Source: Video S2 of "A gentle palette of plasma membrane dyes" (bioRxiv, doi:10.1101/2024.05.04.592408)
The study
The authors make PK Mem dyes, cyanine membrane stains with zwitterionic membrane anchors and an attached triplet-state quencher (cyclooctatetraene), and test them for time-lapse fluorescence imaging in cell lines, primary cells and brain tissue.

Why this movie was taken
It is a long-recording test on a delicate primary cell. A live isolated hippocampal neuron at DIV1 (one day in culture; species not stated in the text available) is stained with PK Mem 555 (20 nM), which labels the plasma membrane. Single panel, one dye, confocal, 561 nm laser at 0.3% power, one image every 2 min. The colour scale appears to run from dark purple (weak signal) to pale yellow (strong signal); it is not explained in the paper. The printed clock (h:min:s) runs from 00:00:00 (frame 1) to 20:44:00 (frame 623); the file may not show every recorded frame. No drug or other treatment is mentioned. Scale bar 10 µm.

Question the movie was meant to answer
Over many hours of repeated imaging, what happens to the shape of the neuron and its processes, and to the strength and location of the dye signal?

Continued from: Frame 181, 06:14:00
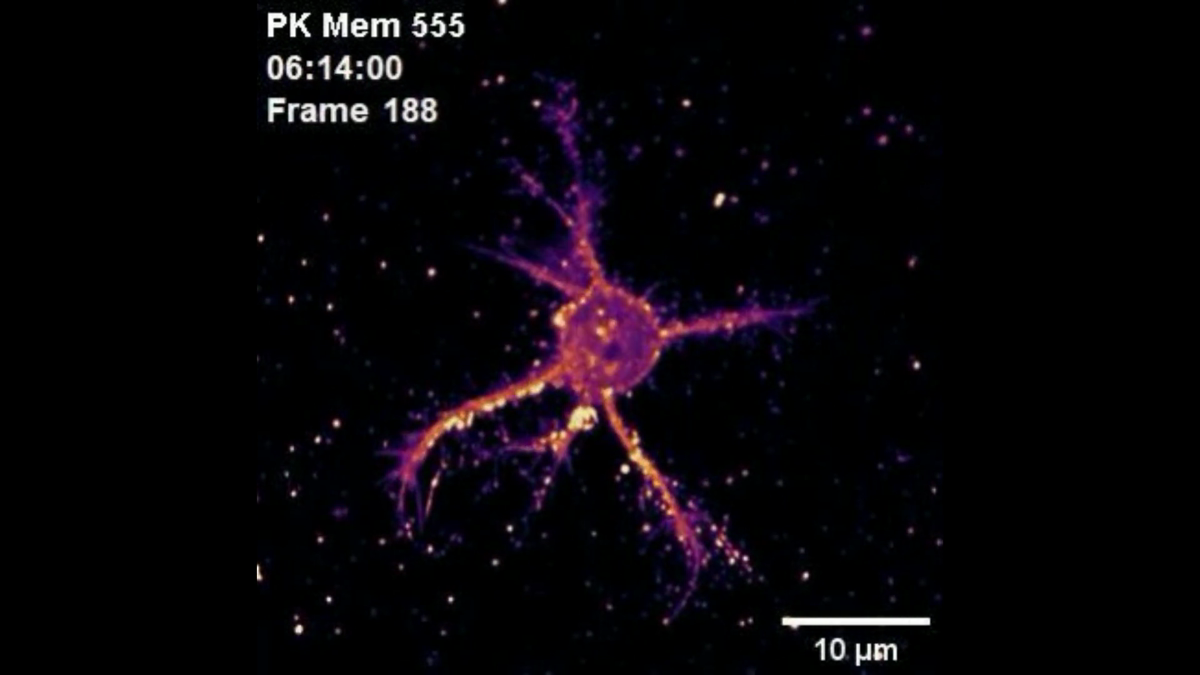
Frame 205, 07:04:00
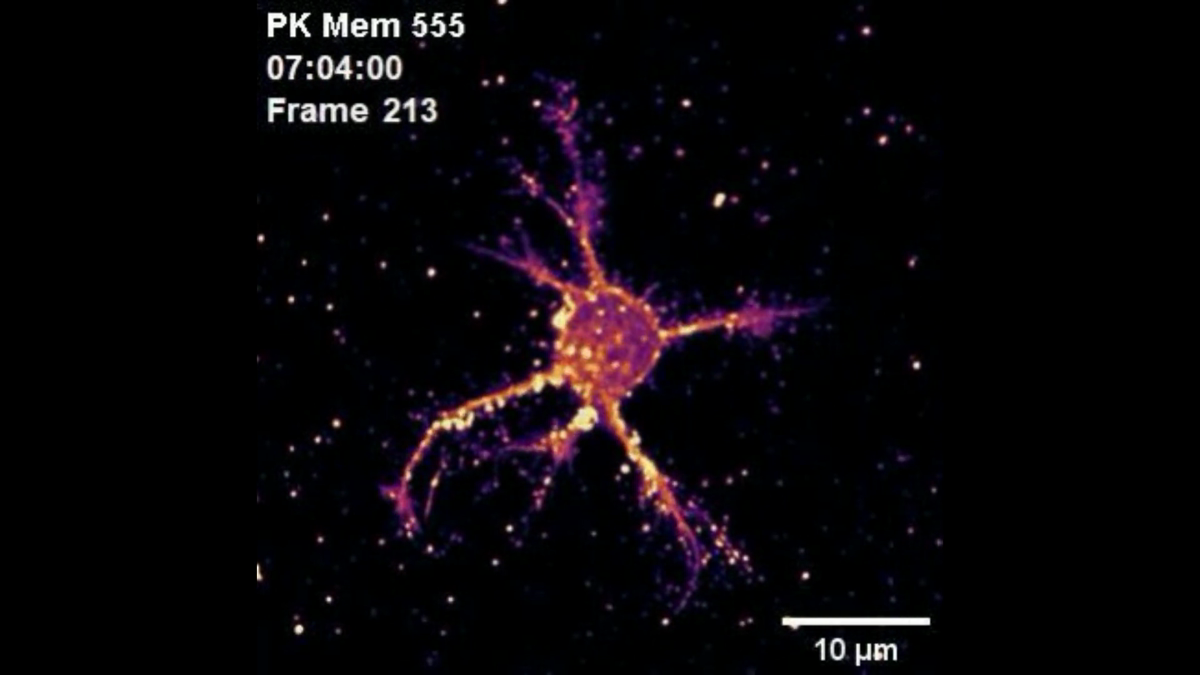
The neuron is probably concentrating endocytosed membrane on one side of its soma. From about 6:30 the half facing the lower-left neurite grows more mottled, and by 7:04 large bright puncta crowd it while the other half stays dimmer. Their positions change between views. Many off-cell spots also brighten at 7:04, so sharper focus adds to the contrast, but it cannot by itself favour one half of the soma. Late endosomes or lysosomes beside the nucleus would fit, although out-of-nucleus position is inferred. The cluster where the upper-left neurite meets the soma also enlarges into an edge-bound clump, still possibly folded membrane.

The neurites remodel without clear net growth. The lower-left distal shaft thins by 6:30, leaving a compact growth cone that persists. The veil at the upper-left base lasts until 6:48, then is gone by 6:56, so that protrusion did not consolidate. The lower-right neurite thickens from its base by 6:40, and a filopodia-fringed swelling appears on the right neurite by 7:04, perhaps further actin waves. The short neurite makes a small fan but does not reconnect.

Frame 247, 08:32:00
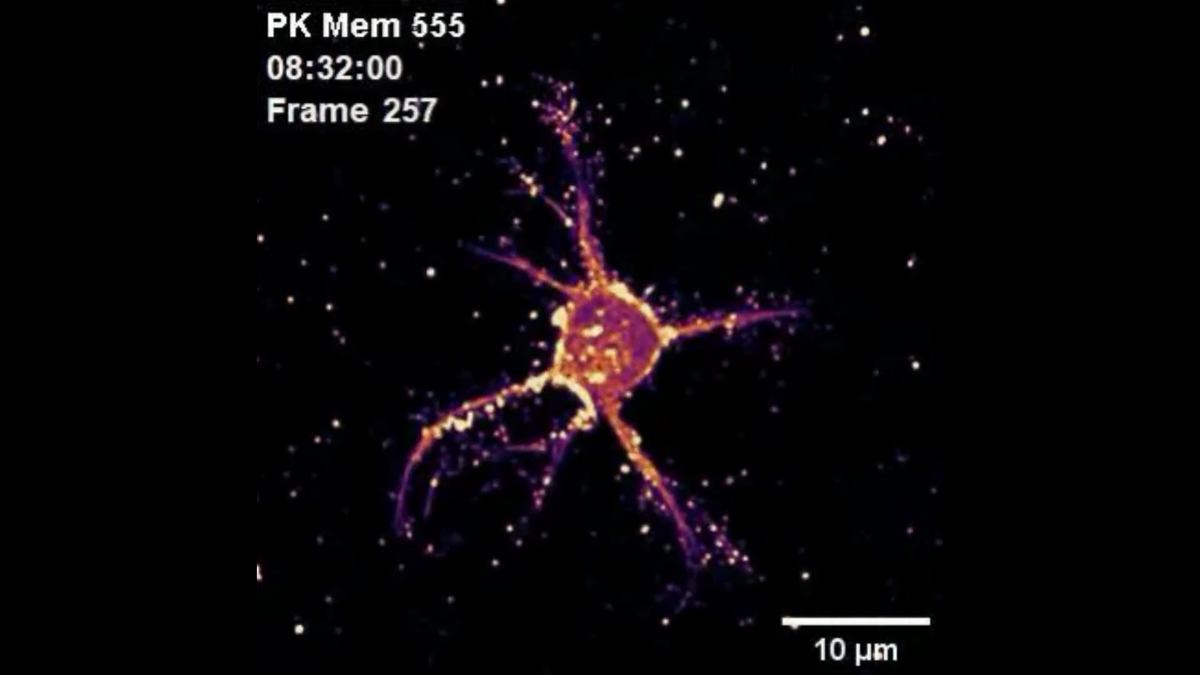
The neuron spends a quiet hour exploring with thin veils, then loses them just as a different level of the cell comes into view. A thin veil returns at the upper-left base and lasts to 8:28, and another fills the angle between the short and lower-right neurites at 7:48, then shrinks and weakly returns at 8:18. By 8:30 the upper-left veil and the lower-left tip's small fan are gone, although substrate spots are then at their sharpest, so this withdrawal is probably real. The right tip was already slender, so withdrawal is not cell-wide.

Thick, bright membrane builds at the soma's margin from about 8:06, near the right neurite's base and along the side facing the upper-left neurite. At 8:30 an arc linking the lower-left and short neurites also appears. Off-cell spots flare at 8:30 to 8:32, showing that the focal plane is moving, so the arc's sudden appearance may be largely a change of level. Membrane folded at the soma's edge, or a margin held taut between neurite bases, would fit.

Large puncta reach both halves of the soma at 7:48, but most of the bright signal stays toward the lower-left neurite. Shafts remain continuous, arguing against fragmentation.

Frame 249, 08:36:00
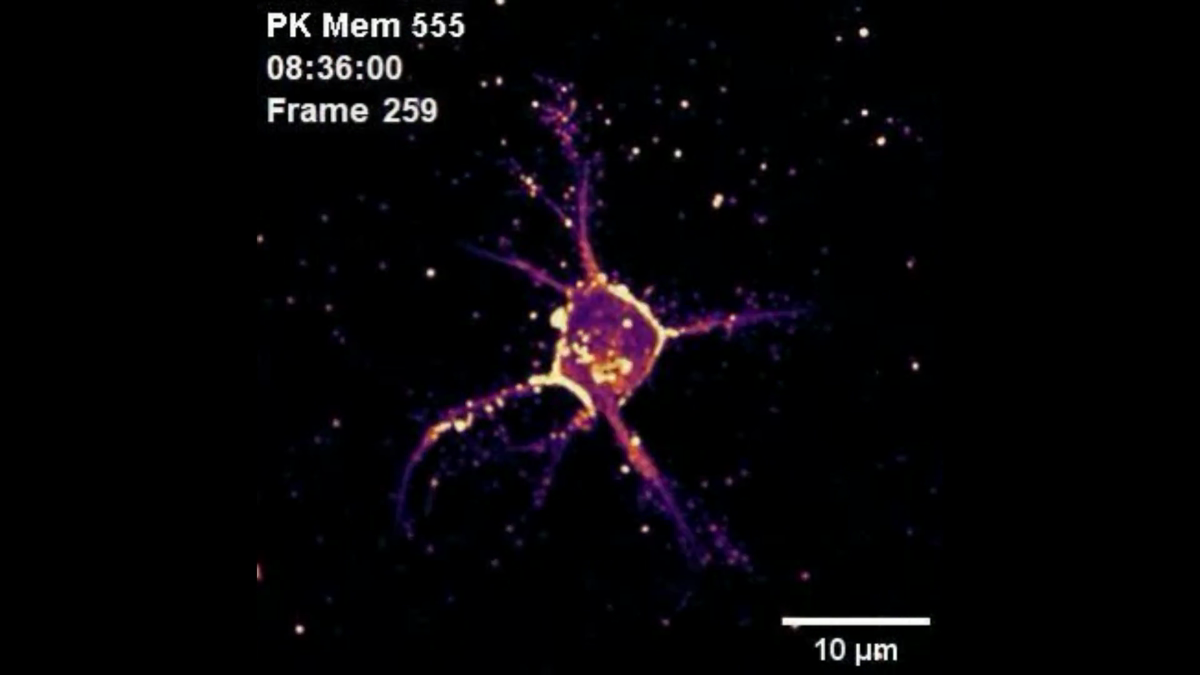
The neuron holds its shape over these four minutes, and most of the change is in which level of the cell is being imaged. Neurites and many off-cell spots dim together while the soma rim sharpens, so the focal plane has probably risen from the substrate into the cell body; the fading shafts need not be losing membrane.

This higher view is informative. Large puncta gather in the soma half facing the lower neurites, beside a darker, mostly smooth region, which strengthens the case for late endosomes or lysosomes packed next to the nucleus, although one punctum overlies that region. Their arrangement differs at each 2 min step, from motion, focus or both.

The thick rim membrane and the arc joining the lower neurites stay bright as substrate-level structures fade, so they probably stand up along the cell's sides, as folds or adherent material would. No neurite visibly shortens further, and the arc still ends on the bright clump at the short neurite's base.

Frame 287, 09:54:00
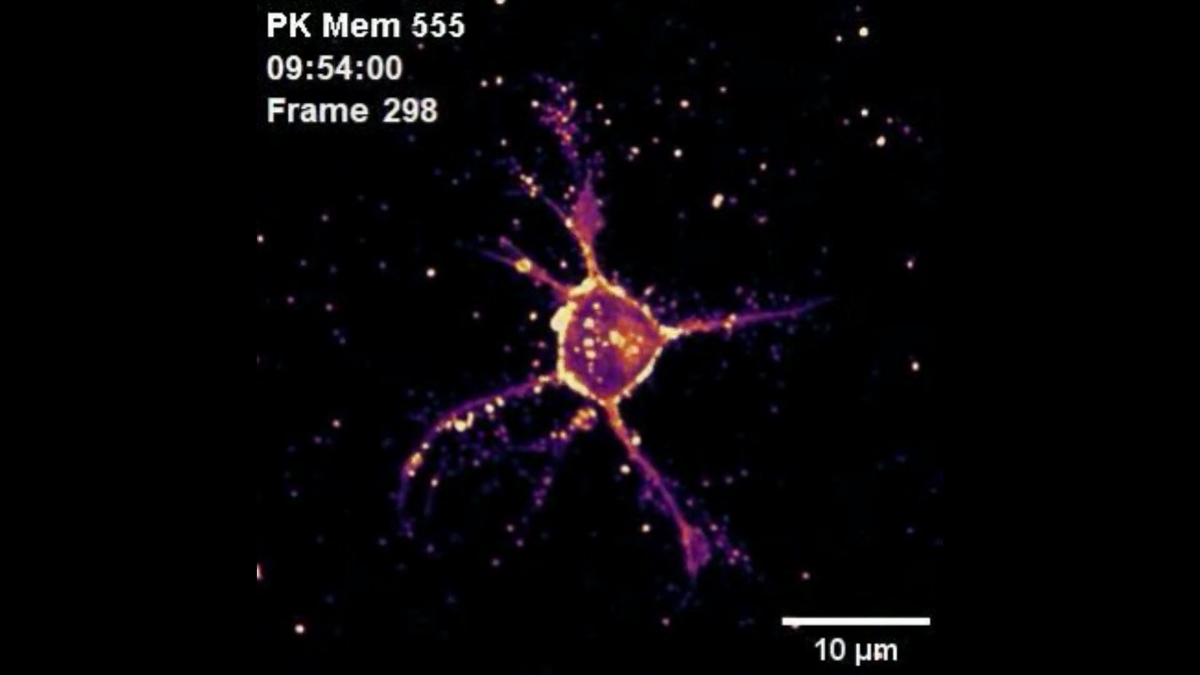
The neuron is turning its probable endosome cluster around the soma, letting go of its short neurite and pushing fresh swellings along the others. Large puncta face the lower neurites until 8:48 and the right neurite by 9:16, about a third of a turn in under an hour, and mostly stay there, although a separate row stands opposite at 9:54. Focus drifts during this time, but that would not carry a cluster sideways; centrosome repositioning or nuclear rotation could, though neither is labelled.

By 8:40 the soma's margin parts from the clump at the short neurite's base. The clump and its row of beads then keep their places, probably membrane left on the substrate.

The lower-right swelling advances irregularly and reaches the tip as a compact growth cone by 9:54, with little net lengthening. The upper neurite's swelling widens into a fan, briefly sprouting a side spike at 9:42, and the right neurite holds out a long curved filopodium from 9:14 to 9:32. Thick rim membrane thins at the upper-right margin, then appears at the upper neurite's base, favouring mobile folds over fixed debris. A ring on the upper-left neurite, stationary from 8:56, may be a swollen vesicle or a small varicosity.

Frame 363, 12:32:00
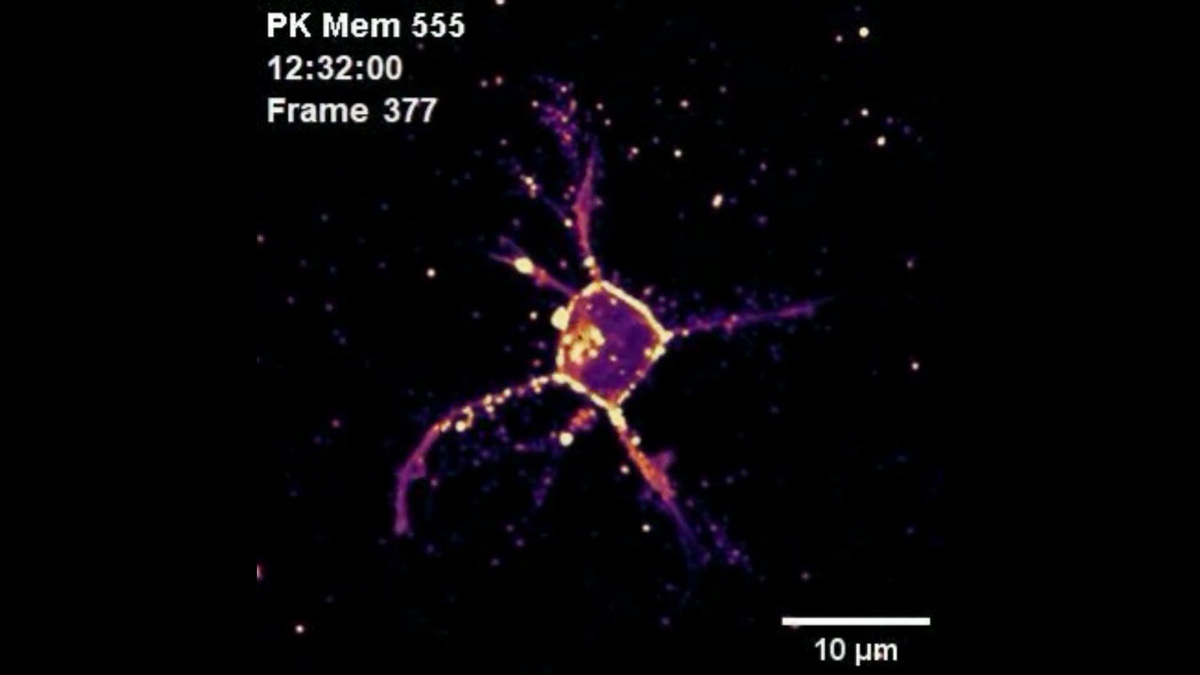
The neuron carries its probable endosome–lysosome cluster through half a turn while its right neurite throws out a long process that fails to hold. From the right neurite's side, the puncta gather below the upper neurite by about 11:00, near the upper-left one by 11:40, and toward the lower-left side by 12:32, with a smooth, darker region always opposite. This makes rotation of nucleus and centrosome together more plausible than random scatter.

Swellings still leave the soma repeatedly. On the right neurite the tip extends about 4 µm as a spindle-shaped growth cone by 11:42. Minutes later the spindle hangs on a curved thread, and by 11:54 the whole process is about 16 µm long and swings to a new angle between views, parts of it out of focus. It has probably lost its hold on the substrate and floats free. It straightens, shortens and is gone by 12:22, as does a second long filopodium sent out along the shaft's axis from 12:08. The lower-left tip likewise gains about 4 µm by 12:28 and loses it by 12:32. Exploration is thus bold but unstabilized.

The abandoned short neurite's beads do not move, though a round bright body appears beside them by 10:42 to 10:56. The outline signal persists.

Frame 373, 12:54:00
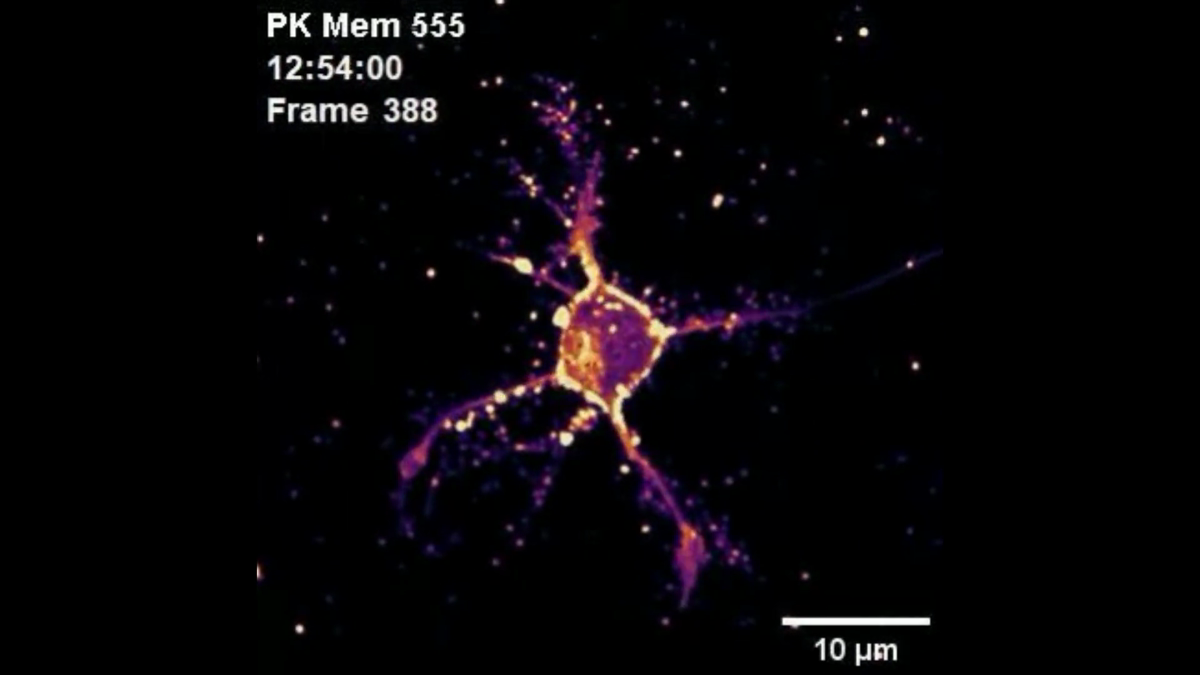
The neuron is trading ground between neurites: its lower-right one advances as its lower-left one withdraws. The lower-right swelling travels about 6 µm from mid-shaft to the tip between 12:34 and 12:44, opens as a filopodia-bearing growth cone, then narrows and ends a few µm farther out. This is the clearest sign yet here of a probable actin wave adding reach, though earlier gains were often lost. At about 0.6 µm per min it is slower than the 2–3 µm per min reported for actin waves in cultured rat hippocampal neurons (PMC5741660). The lower-left tip draws back a few µm into a compact swelling, leaving faint strands, probably retraction fibres.

The right neurite again sends out a very long, straight filopodium, about 7 µm by 12:36 and at the field edge by 12:44. It persists to 12:54, steadier than the upper neurite's side spike, which is visible only at 12:44. By 12:54 the upper neurite's base has thickened, perhaps starting another wave.

The probable endosome–lysosome cluster turns a little further the same way and is back at the lower-left side, so it has gone almost once round the soma since about 8:24. Its puncta give way at times to diffuse signal with small dark holes, suggesting crowded internal membranes around unlabelled lumens.

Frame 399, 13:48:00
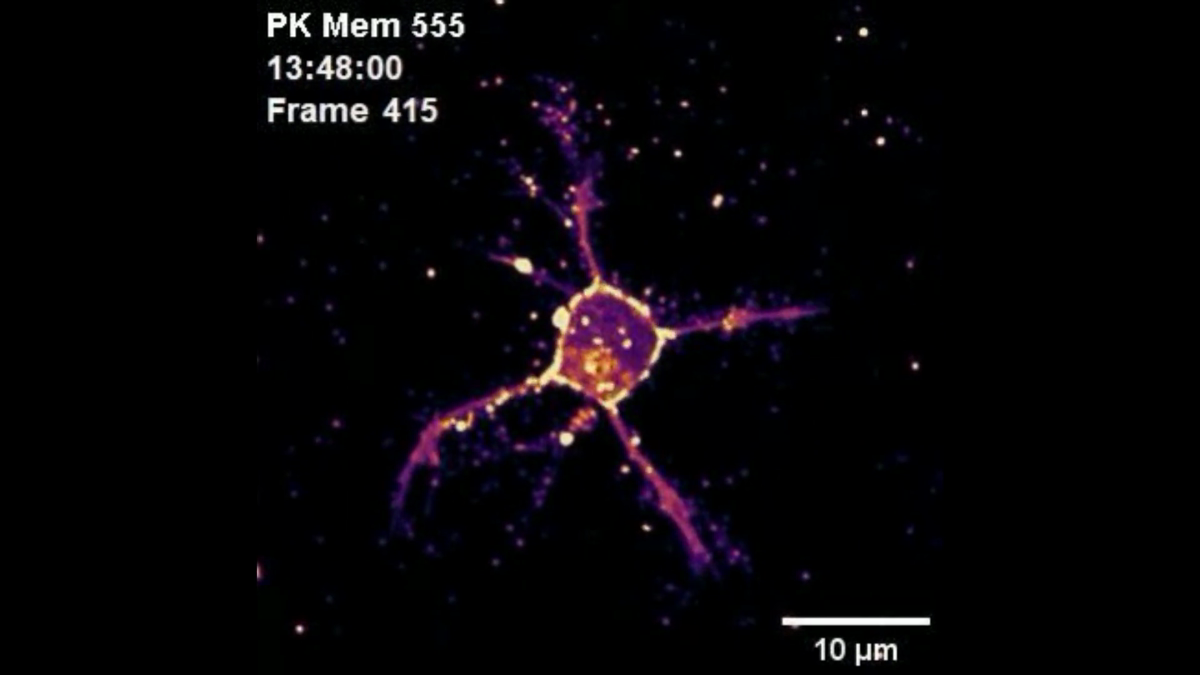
The neuron reverses the trade it had just made: its lower-left neurite regains reach, while its lower-right one gives back its gain. The compact lower-left swelling elongates and advances about 5 µm by 13:20, forks, then thins. By 13:48 a new fan sits at the old bend, with a slender tip beyond.

The lower-right neurite launches another swelling, already mid-shaft at 13:02, which reaches the tip as a small fan by 13:30. The tip nevertheless ends about 2 µm short of its 12:54 position, and another swelling follows by 13:48. Probable actin waves thus recur without consolidating growth. In cultured rat hippocampal neurons, neurites with many waves likewise elongate little (PMC5741660), so frequent waves and poor growth may belong together here. The right neurite's long filopodium withdraws by 13:12, and the upper neurite's fan and later spikes also prove temporary.

The probable endosome–lysosome cluster stays near the lower-left side until 13:36, then shifts about 30° further the same way, toward the lower-right neurite's base, by 13:48. Separate puncta over the smoother region may lie above or below the nucleus. The outline signal persists.

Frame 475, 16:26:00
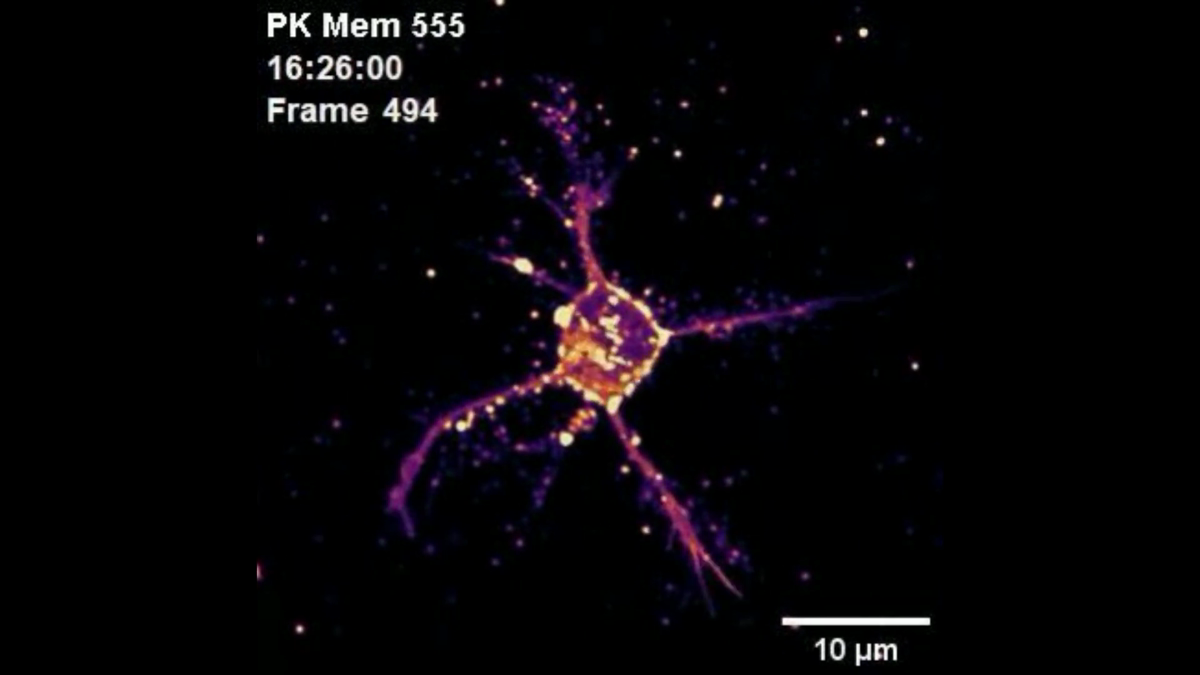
The neuron is probably rearranging its endosomes and lysosomes rather than adding to them. The cluster stays in the half facing the lower neurites, while large puncta and short chains appear over the smoother region at 15:58 and cross it by 16:26. Total signal within the soma outline stays level over these hours, so puncta moving out of the pack is the simpler reading. The focal plane had probably risen at 15:58, when neurites and off-cell spots dimmed, but the chains remain once these partly recover, so focus is unlikely to explain all of it. They may sit above or below the nucleus, or in folds of surface membrane.

The neurites keep exploring without a clear winner. The upper neurite sends a side process from about the same spot at 14:14, 14:48 and 15:04, the later ones reaching about 6 µm, and each is brief; another points obliquely at 15:58 and is lost by 16:26. The lower-left growth cone moves outward by 14:14, then narrows, with no net gain. The right neurite's thin tip ends about 4 µm farther out, and the lower-right tip splits into two filopodia; both gains could be temporary.

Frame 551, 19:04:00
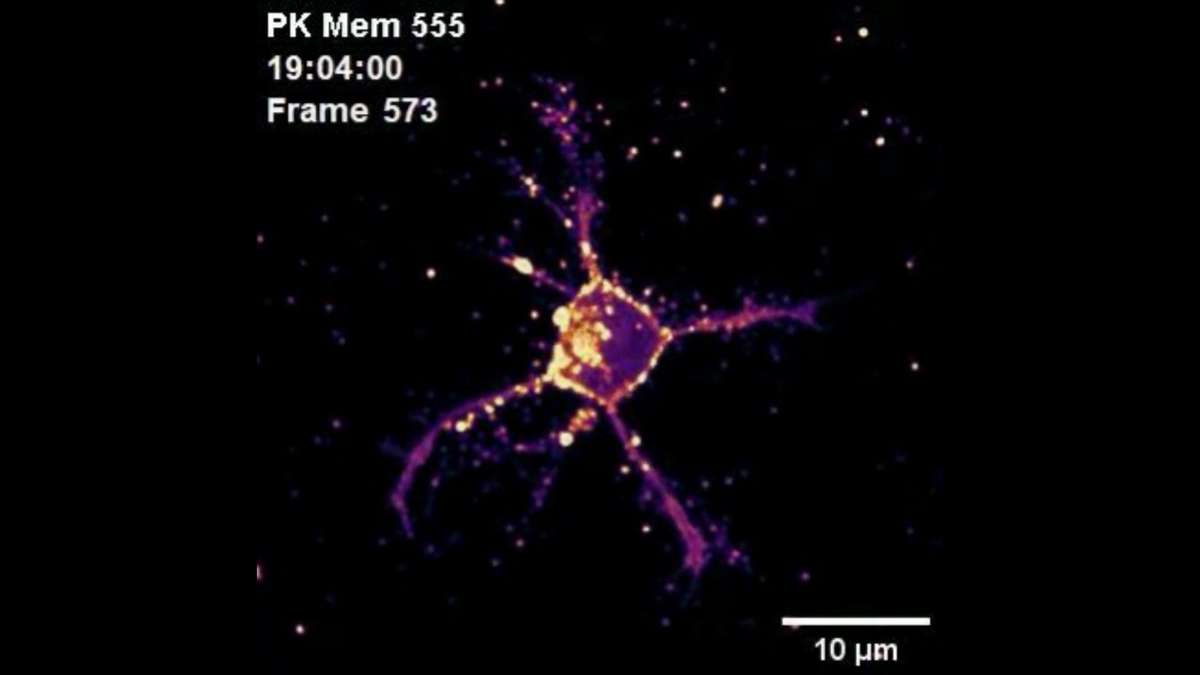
The neuron packs its probable endosome-lysosome cluster onto one side of the soma again. The chains crossing the smoother region at 16:26 break into scattered puncta by 16:52 and are largely gone by 17:44, when dense, bright membrane fills the half facing the lower-left neurite. By 18:36 the cluster reaches toward the upper-left neurite, and it stays on that side to 19:04, opposite a smooth, probably nuclear region. It has therefore swung back by about 40°, against the direction of its earlier circuit, so the motor or tether that places it can act both ways.

The neurites still explore without consolidating. The upper neurite repeatedly sends out short-lived side processes from the same place: one about 6 µm long at 16:52, another about 9 µm at 17:44 that is replaced by a short spike 2 min later, and more near 18:14 to 18:20. This site probably favours actin protrusion but lacks lasting microtubule support. The right neurite loses its thin tip, sends out another long filopodium by 18:12, then ends in a small fork. The lower-right neurite gives up its two filopodia and re-fans a few µm back. Outline signal persists, and no axon stands out after 19 hours.

